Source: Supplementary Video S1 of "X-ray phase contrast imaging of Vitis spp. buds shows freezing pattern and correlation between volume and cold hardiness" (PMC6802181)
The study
The authors use synchrotron X-ray phase contrast imaging to study cold hardiness in buds of three grapevine species (Vitis amurensis, V. riparia, V. vinifera), filming buds during cooling and scanning their shape as they lose hardiness in warm conditions.

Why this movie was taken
It follows one V. riparia bud, on a piece of cane, after 11 days at 22 °C, cooled at about -40 °C per hour by a cold nitrogen gas stream from the top. There is no stain: grey levels come from X-ray absorption and phase contrast, and each frame is a projection through the whole bud, without depth resolution. A 33-gauge needle thermocouple is inserted in the bud (presumably the dark rod). Clock is min:s, 00:00 to 47:55; printed temperatures are in °C (the paper does not explain the red and blue boxes). Original pixel size 2 µm; no scale bar. Frames were aligned to remove slow drift; scratches in a beamline crystal can also appear.

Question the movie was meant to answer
Does the bud tissue change or move during cooling, and if so when, where and for how long?

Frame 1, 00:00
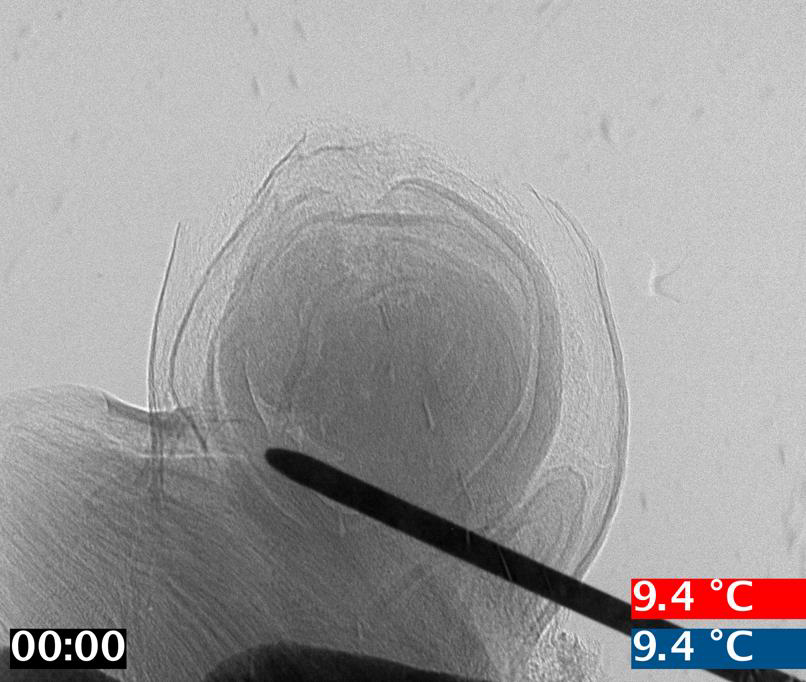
This is an overwintering grapevine compound bud: a preformed shoot, with leaf and often inflorescence primordia, packed inside scales and woolly hairs on the cane. The large, dense, rounded body with nested curved layers is probably the primary bud. The small layered lobe tucked low inside the outer scale, beside the needle, is probably a secondary bud, though a projection cannot settle its depth. Thin outer scales stand off from the core across a more transparent, finely textured space, as expected of hairs and trapped air, while the striated tissue at the base is cane.

From other work, dormant grape buds survive winter by deep supercooling: water around or outside the primordia freezes first, while water inside their cells stays liquid well below 0 °C, until ice forms there and kills them. Solutes and barriers to ice spreading from the cane are thought to help. Eleven days at 22 °C should have cost this bud much of that hardiness, probably through rehydration and renewed growth, so lethal freezing may come at a milder temperature.

At 9.4 °C on both readouts, the water should all be liquid; the smooth, continuous layers give the unfrozen reference. Cooling now tests whether freezing moves or deforms tissue, and which part responds first.

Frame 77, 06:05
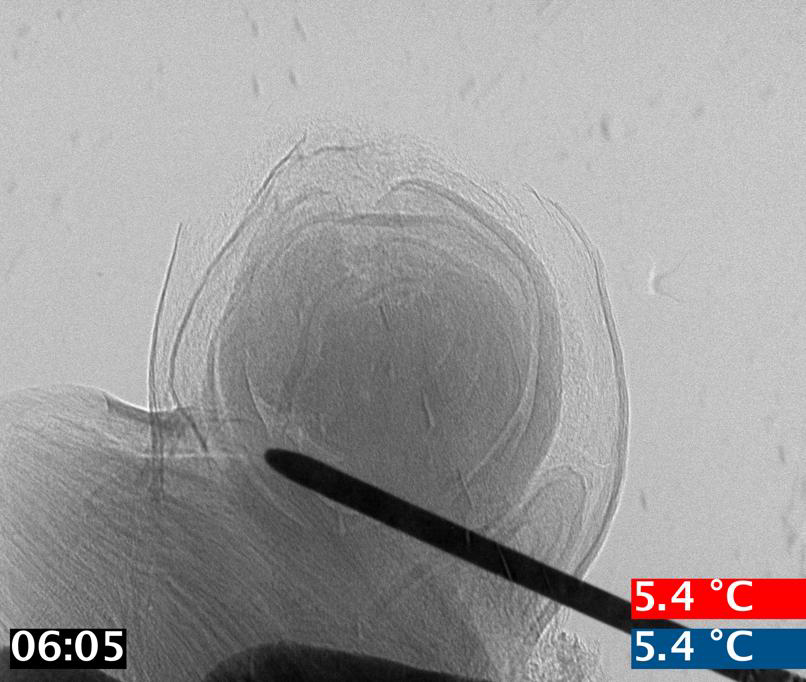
The bud is only losing heat and does not visibly change, as expected while all its water is still liquid. It cools from 9.4 to 5.4 °C at a steady 0.6-0.7 °C per minute, close to the intended -40 °C per hour. No warming blip interrupts the fall, and freezing is ruled out anyway because the tissue stays above 0 °C. The nested layers of the primary bud, the probable secondary bud, the outer scales and the hair-filled space keep their outlines and spacing. Slight differences at the tip of the small lobe are no larger than the variation between neighbouring frames.

Over 4 °C, liquid water changes volume by only a few hundredths of a percent, so thermal contraction should be too small to see here. This makes the interval a useful control: mild chilling and the inserted needle do not by themselves visibly displace tissue. Clear movement below 0 °C would therefore point more strongly to ice formation or to water redistributing around it.

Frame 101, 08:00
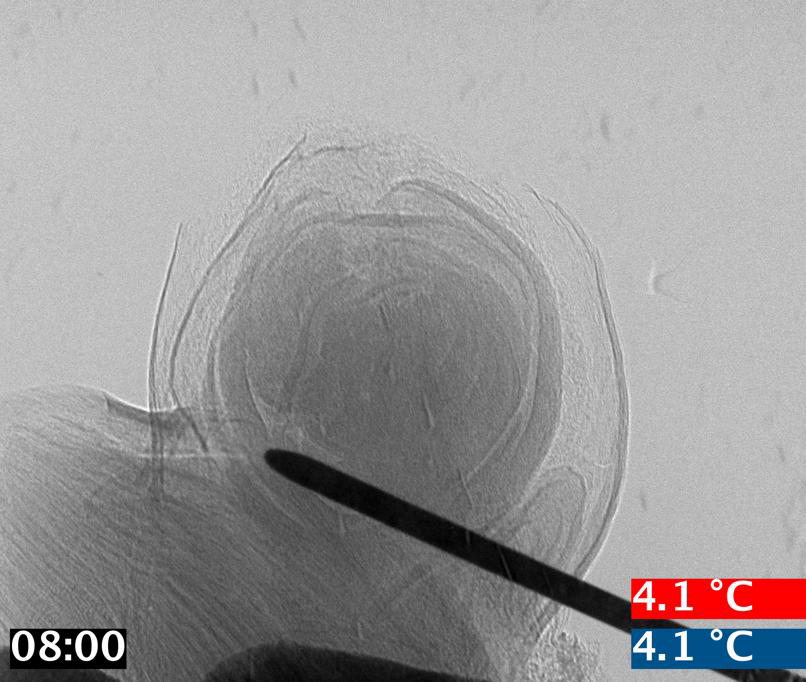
The bud is still only cooling, with no visible change in its tissues. It falls from 5.4 to 4.1 °C in just under two minutes, about 0.7 °C per minute and the same pace as before, so all its water should still be liquid. The primary bud's nested layers, the probable secondary bud, the outer scales and the hair-filled gap between scale and core keep their shape and spacing.

The stillness fits the physics: water is close to its density maximum near 4 °C, so its volume hardly changes here. It also says something about the living tissue: the scales and primordia do not visibly lose turgor, shrink or shift in response to chilling alone, at least on this timescale and in projection. This extends the unfrozen baseline; the first temperatures at which ice could form are still more than 4 °C away.

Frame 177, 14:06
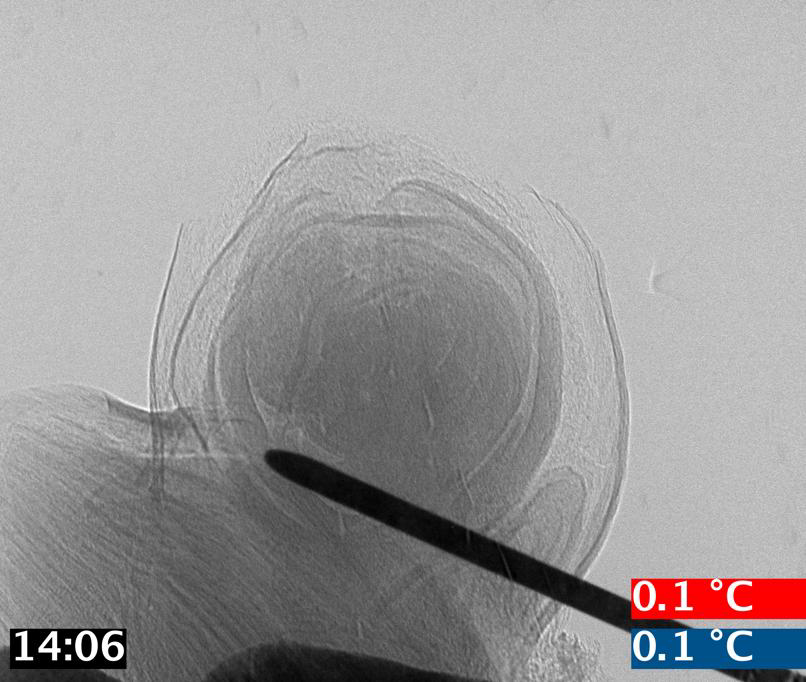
The bud reaches the melting point of pure water still unfrozen and looks unchanged to the eye. It cools from 4.1 to 0.1 °C in about six minutes, an even 0.66 °C per minute. The primary bud's layers, the probable secondary bud, the outer scale and the hairy gap keep their outlines and spacing.

One slow trend lies below what the eye catches: since the start, the primary bud's tip has settled roughly 10 µm toward the cane (scaled on the needle's nominal 0.2 mm width), with a tilt of a fraction of a degree. Ice cannot cause it above 0 °C. Slight drying in the gas stream, relaxation around the needle or a slow turn of the sample could. This creep, under 1 µm per minute, is therefore the unfrozen baseline.

Nothing need happen on crossing 0 °C. Solutes lower the melting point, typically by a degree or so, and below that water can stay liquid until something nucleates ice. From here the bud can begin to supercool, and freezing should appear as warming at the thermocouple, perhaps with tissue movement.

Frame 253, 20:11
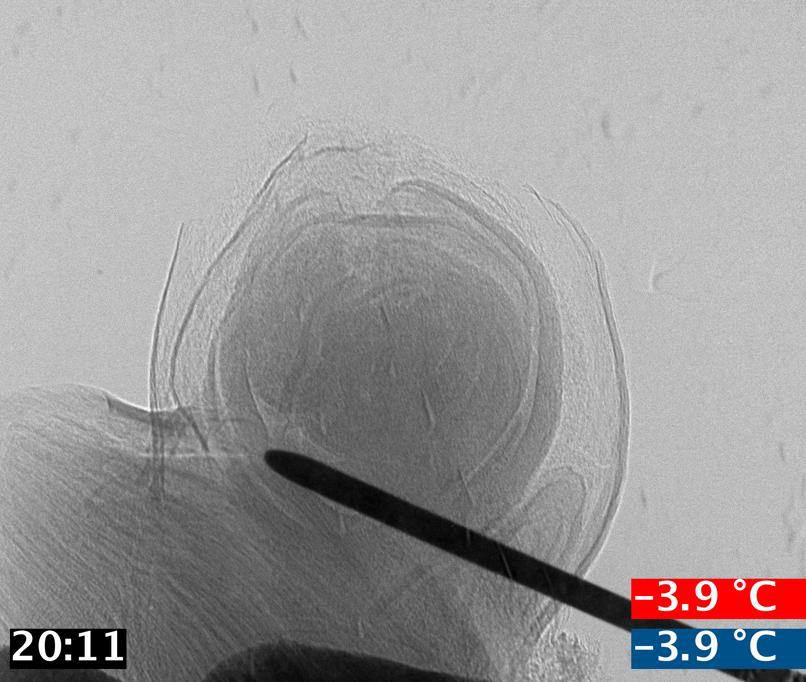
The bud is now probably supercooled: at -3.9 °C it lies below the likely melting point of its sap, about -1 to -2 °C, yet shows no sign of freezing. It cools 4 °C in six minutes at the same 0.66 °C per minute. The printed values have followed a single straight line since the start, so they may be smoothed or interpolated; the absence of a blip is weaker evidence than the stillness of the tissue. The primary bud's layers, the probable secondary bud, the outer scale and the hairy gap keep their shape and spacing, with only a few more micrometres of the slow settling toward the cane seen above 0 °C.

That settling does not speed up below the melting point, so being cold enough for ice is not by itself enough to move the tissue. Ice needs a nucleus, and apparently none has acted near the needle, though a small freezing event in the distant cane could escape both thermocouple and image. In other grape buds, water outside the cells often freezes between about -5 and -10 °C, so the first freezing may be near.

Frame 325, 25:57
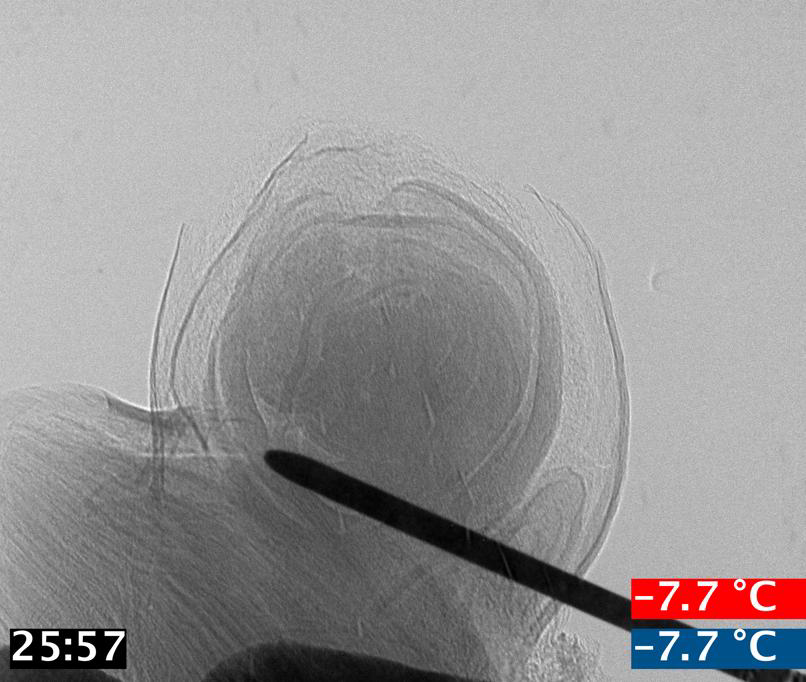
The bud still appears to be supercooled, now about 6 °C below the probable melting point of its sap, and its tissues have not visibly moved. It cools from -3.9 to -7.7 °C at an even 0.66 °C per minute. So straight a line may be smoothed, which means small releases of heat cannot be excluded, but the tissue agrees: the primary bud's layers, the probable secondary bud, the outer scale and the hairy gap keep their outlines, and the slow settling toward the cane fades out, adding only about 4 µm. If ice were drawing water out of cells on a large scale, layers should shrink or gaps widen, and neither happens.

The bud is now inside the range where water outside the cells often freezes in other grape buds. Either no nucleator has acted and ice has not entered from the cane, or freezing is too small or too brief to register. This liquid state is metastable: further cooling makes nucleation more likely, and a larger fraction of the water would freeze at once when it starts.

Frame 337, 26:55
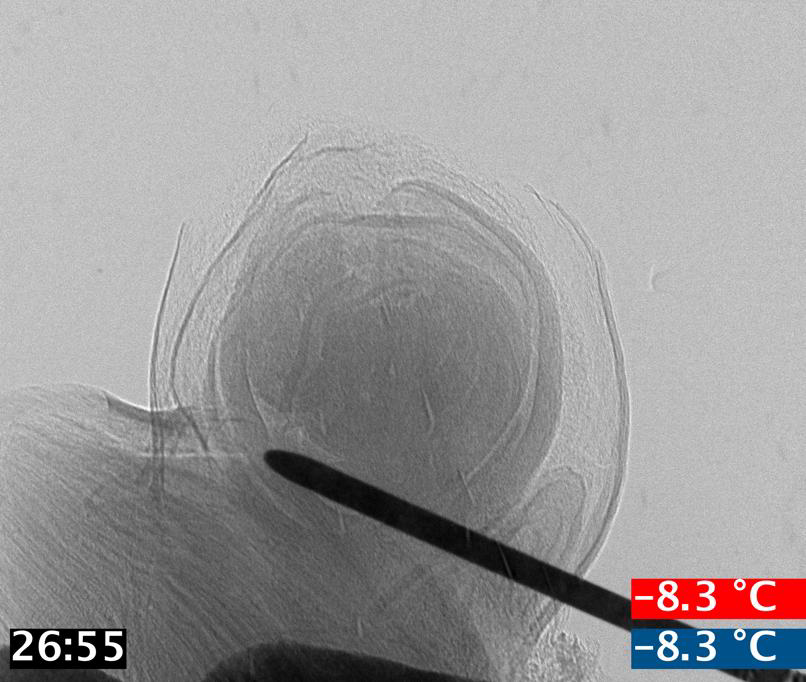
The bud shows no sign of freezing and is probably still supercooled. It cools from -7.7 to -8.3 °C in just under a minute. The primary bud's layers, the probable secondary bud and the thin outer scales keep their positions to within about 1 µm, and the hairy gap neither opens nor closes.

This stillness is the firmer evidence here. The printed temperature also falls without a pause, but it keeps to one straight line and may be interpolated between sparser readings, so a small burst of heat lasting seconds could be hidden. Small or distant freezing, for example in cane vessels or a few wet hairs, could also go unnoticed. Because the tissue holds still, its cells are probably not losing much water to ice outside them. Water held in small, separate compartments with few effective ice nucleators would explain this delay, but the images cannot show that directly.

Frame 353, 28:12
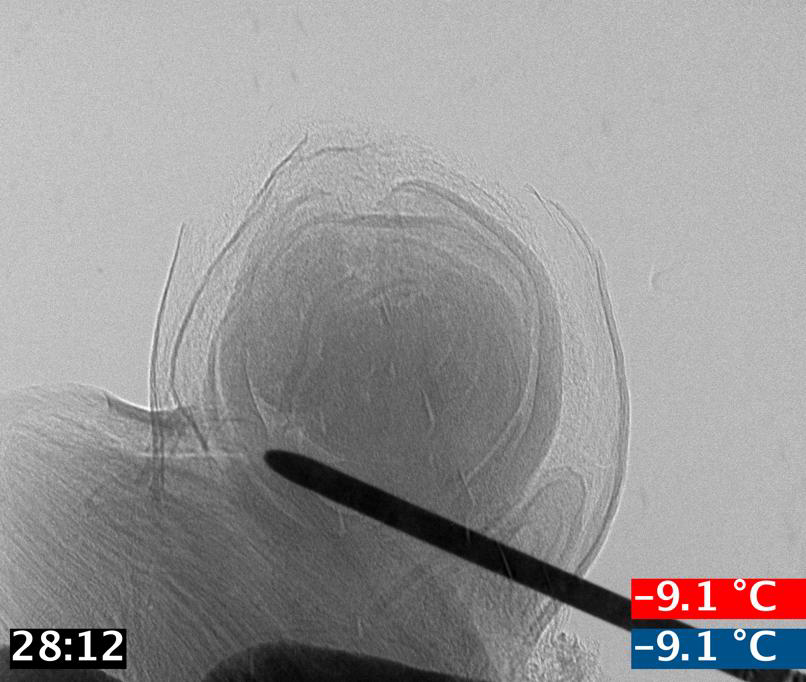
The bud stays apparently unfrozen and motionless, probably supercooling a little deeper. It cools from -8.3 to -9.1 °C in 77 seconds, about 0.6 °C per minute, with no plateau or rebound in the printed values. The primary bud's layers, the probable secondary bud and the thin scales on both flanks keep their shape and position, with differences no larger than flicker between neighbouring frames. Even the slow settling of the earlier minutes has stopped.

The bud is now near the cold end of the range where water outside the cells often freezes in other grape buds. After 11 warm days its tissues are probably wetter and less hardy, so this persistence suggests that effective nucleators are scarce rather than that the cells have kept full winter protection. Small or distant freezing remains possible, but nothing here shows cells losing enough water to ice to shrink the tissue.

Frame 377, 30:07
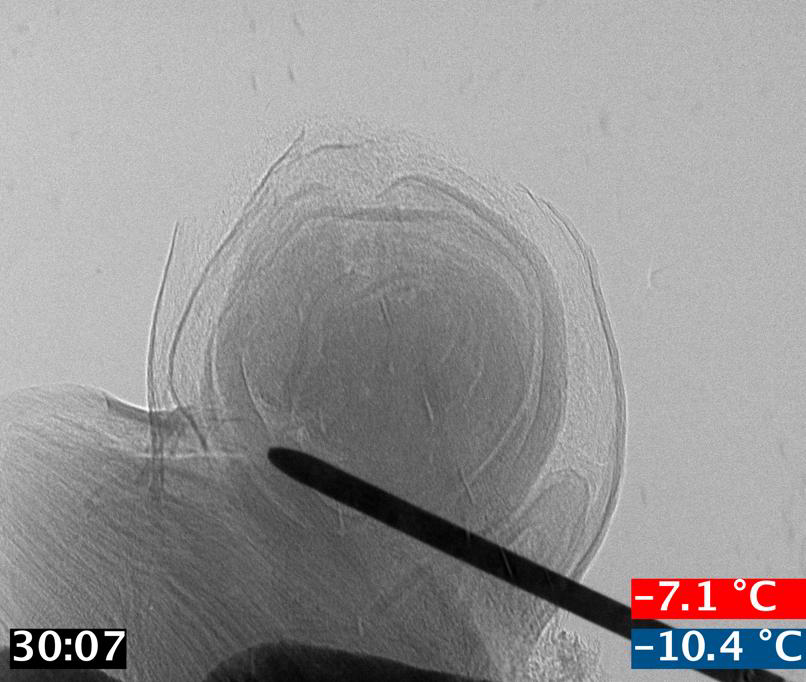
The supercooled bud now freezes, and its tissue starts moving at once. The red-box reading leaps from -9.4 °C at 28:36 to -5.5 °C within one five-second frame, peaks at -4.7 °C at 29:10, then falls to -7.1 °C; the other readout continues its line to -10.4 °C, so it is probably a reference line for the cooling without freezing. Such latent heat confirms that much water near the needle had stayed liquid.

Movement does not lag this heat: at 28:36 the primary bud's tip, its flank facing the secondary bud and the outer scale there already shift by a few micrometres. The cane-side flank follows about 40 seconds later, which hints at spread across the bud. By 30:07 the tip has advanced about 45 µm and both flanks have moved outward, a stretch of about 1.4 percent, while the secondary bud is displaced outward and the scale beside it bends inward, narrowing the hairy gap. The cane moves far less.

Growing ice, which takes about 9 percent more volume than water, is the simplest cause. Whether it lies outside cells or lethally inside them is not shown.

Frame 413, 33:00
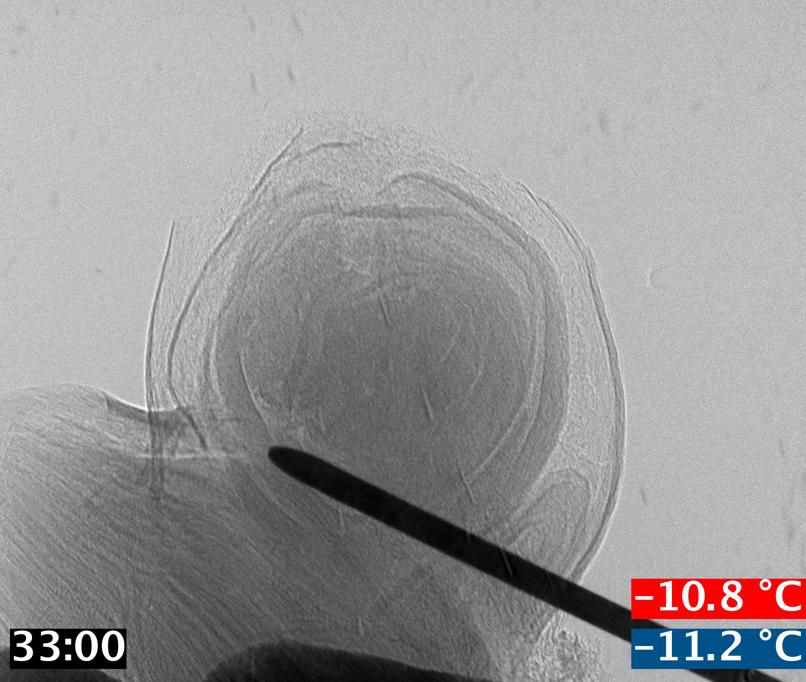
The primary bud keeps swelling for the first part of this interval and then stops. Its tip gains another 15-25 µm, for a total of roughly 60-70 µm, nearly all of it before about 31:30-32:00. The outer scale beside the secondary bud bends further inward and the free scale on the cane side splays further outward. About half of the total displacement was complete about a minute after freezing began and nine-tenths within two to three and a half minutes, depending on the part.

Meanwhile the needle reading falls from -7.1 to -10.5 °C by 31:24, then eases to -10.8 °C as released heat drains into the cold gas. Its decline runs in straight segments, so it may be interpolated and fine thermal detail is unreliable. The other readout nearly stops at -11.1 to -11.2 °C.

The primary bud is now about 2 percent longer and wider. If it swelled equally in depth, its volume rose about 6 percent, close to what wet tissue would gain if most of its water froze in place. Large-scale withdrawal of water to ice elsewhere should instead shrink primordia, as in extraorgan freezing (PMC6521125).

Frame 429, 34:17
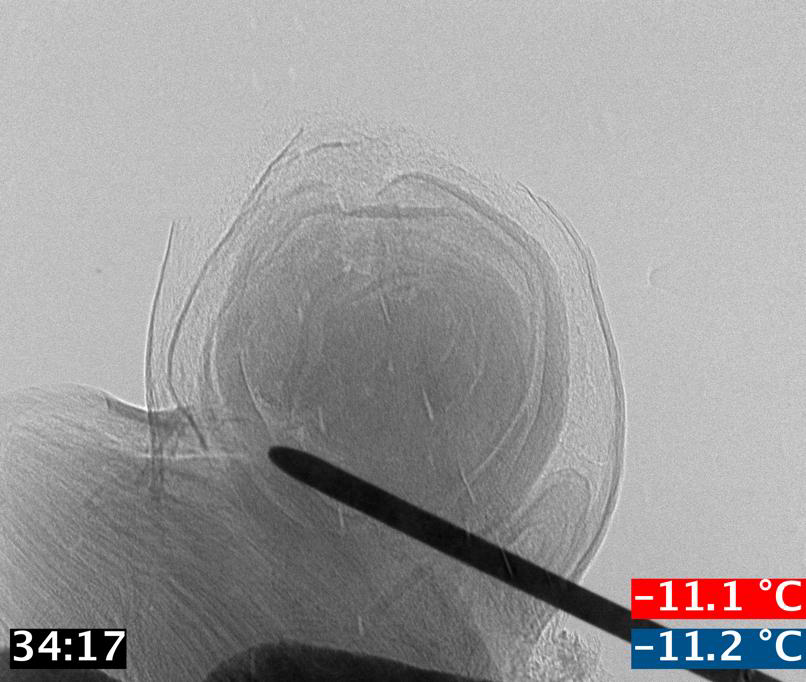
The frozen bud is coming to thermal balance with its surroundings, and any freezing still under way near the needle must be slow. Its reading eases from -10.8 to -11.1 °C while the other readout stays at -11.2 °C, so cooling is probably being held here. The shrinking gap, from 0.4 to 0.1 °C, fits leftover heat draining away, perhaps with a trickle of late freezing; the two values agreed exactly before freezing, so a fixed offset between them is unlikely.

The swelling has ended. The primary bud keeps its bulge, with its tip moving no more than about 2 µm, and the secondary bud, outer scales and hairy gap hold their spacing. Ice at -11 °C should draw on liquid water with a suction of roughly 13 MPa, so any cells still liquid and freely connected to it should lose water and shrink. That the bulge does not relax suggests that such loss is slow, restricted or largely finished, or that most cells have already frozen inside.

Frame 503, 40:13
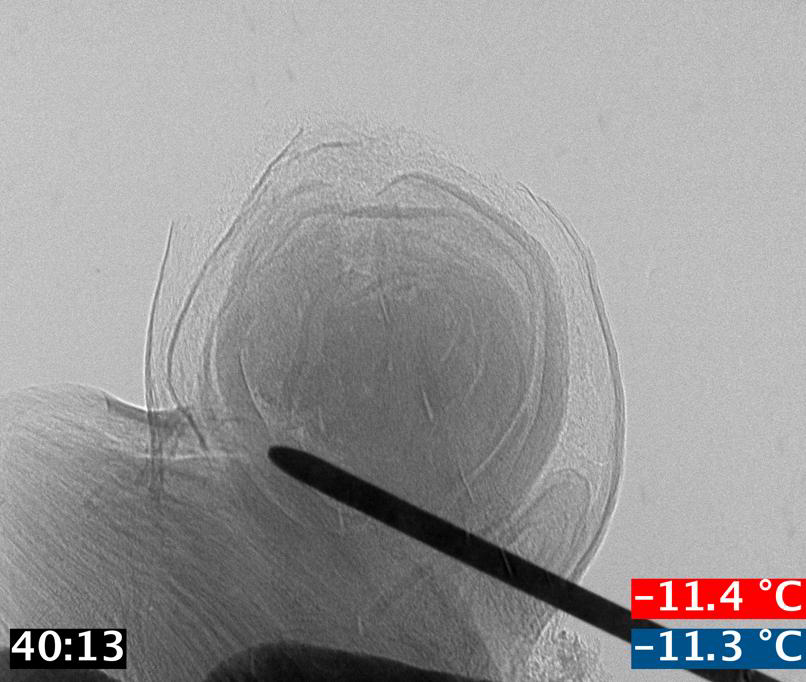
The frozen bud is now held almost isothermally and shows no further swelling. The reading near the needle falls to -11.3 °C within a minute, then changes by only 0.1 °C in five. It now lies 0.1 °C below the other readout, so the small remaining difference is no evidence of a trickle of late freezing.

The primary bud keeps the same enlargement of about 2 percent, and its tip layers, the outer scales, the hairy gap and the cane hold their places to within about 2-3 µm over six minutes. The only hint of change is in the inner leaf-like layers of the secondary bud, which lie very slightly farther from the primary bud, by at most about 3 µm. If real, this occurs at nearly constant temperature, so thermal contraction is an unlikely cause; slow water movement to ice already present or relaxation of strained tissue could explain it. Neither shows whether the cells survive.

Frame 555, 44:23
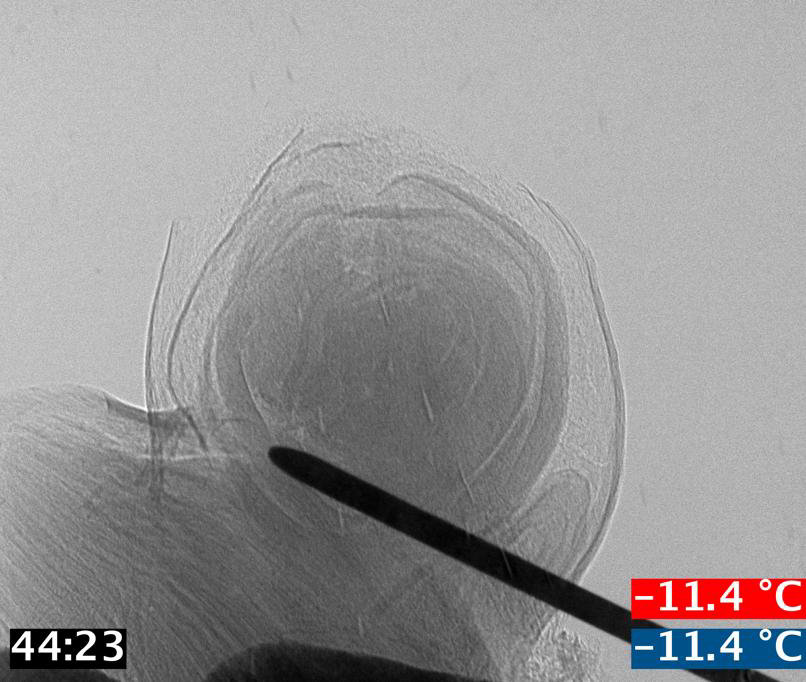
The frozen bud is now essentially at rest, in near thermal balance. The reading near the needle stays at -11.4 °C for more than four minutes while the other readout eases from -11.3 to -11.4 °C, so no measurable heat of freezing is reaching the needle.

The primary bud keeps its bulge, and its tip layers, the outer scale, the secondary bud and the hairy gap hold their positions relative to the cane; the whole image shifts together by a few micrometres, which is not tissue change. The faint movement in the secondary bud does not clearly continue.

At steady temperature, the pull of ice on cell water no longer grows, so exchange should slow as cells approach balance with the ice. Stillness fits that, but also fits cells whose water loss is blocked or that have already frozen inside. The visible movement thus belongs to the first few minutes after freezing began, rather than to the hold.

